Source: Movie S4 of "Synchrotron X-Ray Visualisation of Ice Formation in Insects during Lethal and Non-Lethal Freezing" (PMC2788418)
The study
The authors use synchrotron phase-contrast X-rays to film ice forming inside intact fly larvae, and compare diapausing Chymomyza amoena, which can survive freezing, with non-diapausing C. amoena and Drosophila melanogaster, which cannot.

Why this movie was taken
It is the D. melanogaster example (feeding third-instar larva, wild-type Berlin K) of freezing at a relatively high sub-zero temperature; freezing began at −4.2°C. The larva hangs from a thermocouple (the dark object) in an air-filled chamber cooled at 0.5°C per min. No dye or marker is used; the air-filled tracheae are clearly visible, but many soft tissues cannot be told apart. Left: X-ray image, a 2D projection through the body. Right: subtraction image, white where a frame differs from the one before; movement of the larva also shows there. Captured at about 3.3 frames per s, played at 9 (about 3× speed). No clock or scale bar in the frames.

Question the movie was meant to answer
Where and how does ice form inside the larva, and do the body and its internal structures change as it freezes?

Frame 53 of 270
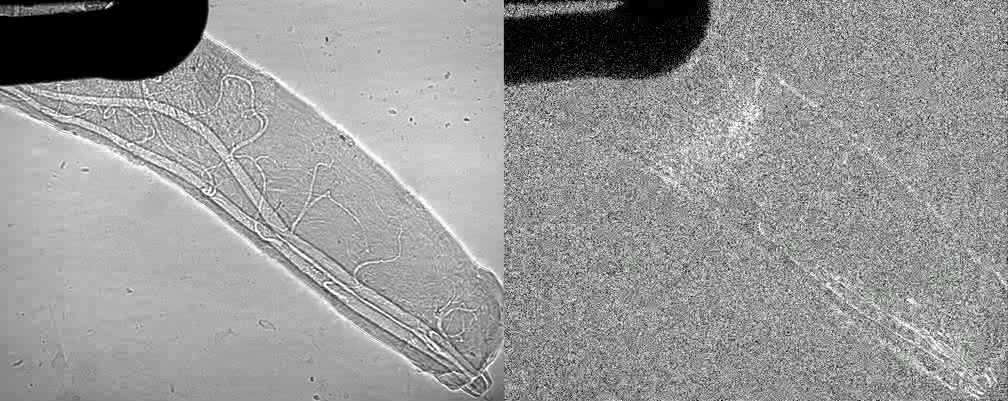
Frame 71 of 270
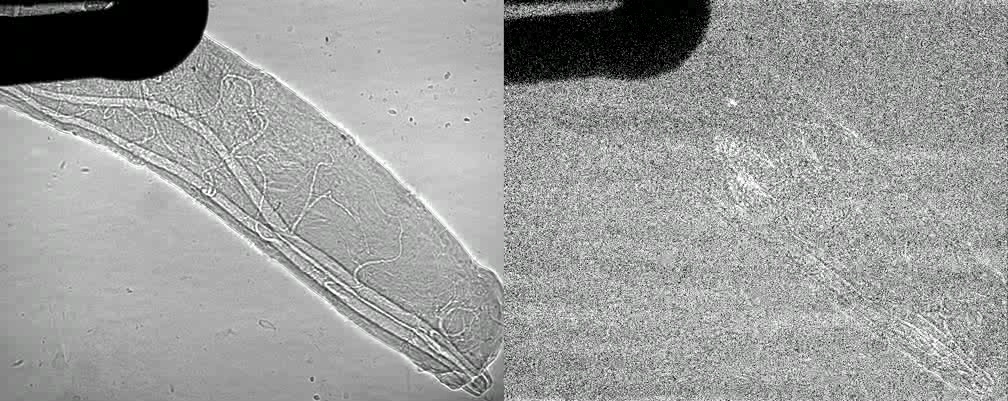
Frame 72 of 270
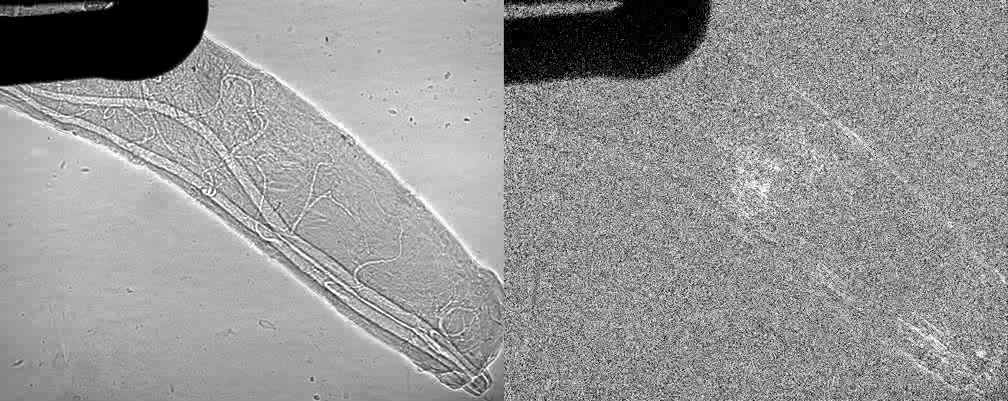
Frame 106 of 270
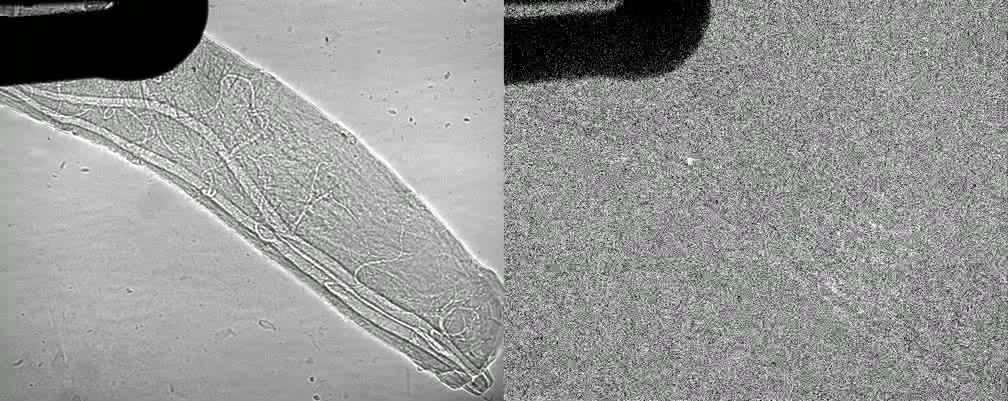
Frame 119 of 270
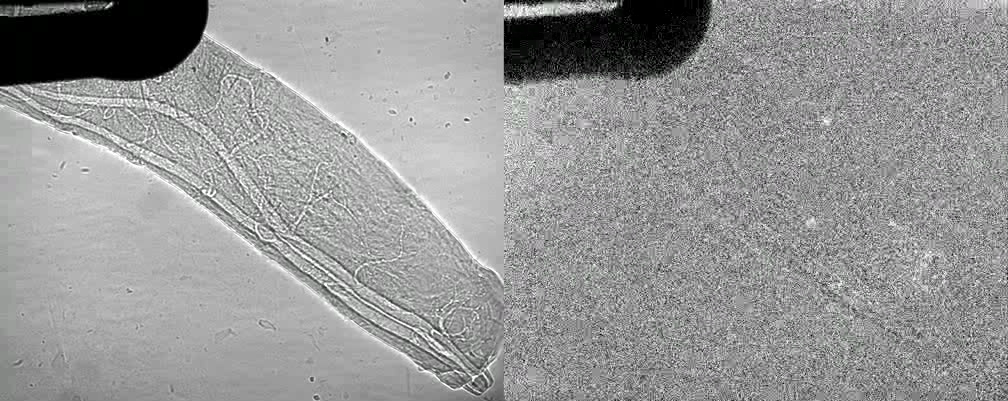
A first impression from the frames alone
Compact events light up ahead of the ice zone, not only behind it. Seen: while the main zone is still in the thermocouple half or mid-body, compact signals appear near the posterior end. There is a small one beside the posterior trunks at frame 53, one near the coil at 72, one at the posterior flank near 100, and a strong lobed patch on the posterior trunks at 116, when the ring-shaped zone is still short of it. Inference: pockets left unfrozen behind the front cannot explain these unless ice arrived there earlier without being seen. Alternatives are a jolted trachea or spiracular structure, gas displaced within or expelled beside the airway, hindgut contents moving under pressure, or independent nucleation. The notes treat the spots mainly as residual freezing after the front, so this subset weakens one explanation for all of them.

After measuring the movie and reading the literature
X-ray flashes appear ahead of visible ice zone
In one freezing fruit-fly larva, 12 compact spots flashed ahead of the visible freezing zone, and most flashes in this movie last as if a patch changed for a single exposure and then recovered, which does not fit pockets of fluid simply freezing once; ice crystals briefly deflecting the X-ray beam is a likely but untested cause.

As this fruit-fly larva freezes, a diffuse zone of change creeps from the thermocouple towards the tail. The first reader noticed compact signals beyond it. They are real. The zone's leading edge is at 120 px at frame 52, 220 at 70, 320 at 100 and 350 at 118. Of 17 detections ahead of it, 5 are moving trunk or body edges; 12 are compact events, some more than 200 px ahead near frames 52-72, the last ones only 28-60 px ahead. The largest, at frames 57-60 beside the posterior tracheal coil, was missed because it fell between the stills. No spots occur before freezing.

Their timing is the new part. The subtraction panel compares consecutive images: noise correlates only at lag 1 and a body jolt flashes for one frame. A pocket that freezes and stays frozen should flash once. Yet 68 of 94 tracked events last exactly two frames, with the same outline (median r 0.81), as if something changed for one exposure and recovered. Among the 12 ahead, 7 last two frames, the large one lasts four with one outline, and 4 do not fit. In the direct image the large patch falls from 144 to 129 grey levels and is 142 one frame later. In S2, 97 of 112 events last two frames.

The cause was not tested. Diffraction fits best: with a 15 keV Si(111) beam and a detector about 1 m away, an ice crystal passing through its Bragg angle would throw light out of view and leave a brief filled shadow. Early posterior flashes would then mean that some ice was already there, consistent with an early texture rise that movement may share.

Several results speak against or fail to help. Of 54 two-frame events only 18 clearly darken, 5 brighten and 31 show nothing clear; some stay dark, perhaps through compression. Recurrence at one site exceeds chance only in S2. By local texture, only 3 of the events ahead of the edge lie below 30% of final change. Whether events lead a zone edge was not measured in other movies.

The source paper reports isolated events throughout the body, in this movie too, and reads them as compartments freezing; Fig. 3 shows this larva without events and Fig. 5 shows events in another. It does not report events ahead of the zone, two-frame duration or recovery. The reader's doubt about residual freezing is supported for the early posterior events; its tracheal and gas alternatives are not favoured but not all excluded. Uncompressed frames, or a detector for diffracted beams, would settle it.

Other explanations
(a) Small compartments freezing once (authors' view), or independent nucleation ahead of the front: about 25%. For: events occur only during freezing, are compact and scattered, and some stay dark in the direct image. Against: two-frame footprint, recovery of the largest patch, and no more permanent change at sites than beside them (texture p=0.54, n=34, a weak test). Freezing with a momentary darkening cannot be excluded. 
(b) Tracheal or spiracular jolt, trunk movement: about 5% for the 12 compact events, but it explains the 5 discounted detections and perhaps 66-67. 
(c) Gas displaced, or hindgut contents moving under pressure: about 10%. The large patch is filled, dark, stationary and reversible, with no bright rim; brief fluid movement that reverses remains possible. 
(d) Codec or detector artefact: about 10%. Against: fresh noise each frame, one-frame jolts, no spots before freezing or outside the larva. The direct-image test is itself limited by the codec. 
(e) Ice already at that depth but too thin to show, or hidden by projection overlap: compatible with the best explanation, not separable in 2D. 
(f) Residual freezing behind the front: fits the place of many later events (62 of 90 at sites with >=70% of final texture), not the early posterior ones.

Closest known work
Nearest, opened: PMC2788418 (the source). Same: isolated events throughout the body in this movie, and S1-S3. Left as new: 12 events placed ahead of a measured zone edge, the two-frame duration (68 of 94; 97 of 112 in S2), the recovery of the largest one, and hence the doubt about 'compartments freezing'. 
Opened in passages: PMC6209288, ice grains in gel beads by synchrotron CT and diffraction; grains seen by absorption, no transient flashes. 
Abstract only: PMC4453972 and PMC3769054 (deliberate Bragg imaging of ice; same physics, no organism); PMC10920745 (dark-field CT of freezing tissue); PMC2586655 (MRI of cold insect larvae); PMC11615429 (visible-light subtraction of freezing leaves). 
Eight searches returned no report of diffraction flashes in X-ray movies of freezing animals; Bragg extinction spots in transmission images of polycrystals are established knowledge, recalled rather than read here.

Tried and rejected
Lag-2 subtraction as the cause of two-frame events: rejected by noise autocorrelation and one-frame jolts. Codec smear: same controls. Lasting change at event sites: none above neighbours, weak test (n=34). Same-site recurrence: clear only in S2, within the null range in S4, S1 and S3, so not used as support. Duration in S1/S3: not testable with every second frame. Local-texture ranking in S4: only 9 of 90 events fall below 30% of final texture, with negative fractions, and some of these lie behind or inside the zone; only 3 (57-60, 59-60, 99-100) are also ahead of the zone edge. Ahead events at 56, 72 and 55-56 already had 41-44% of final texture, which may mean early ice but also weakens 'ahead of any change'.

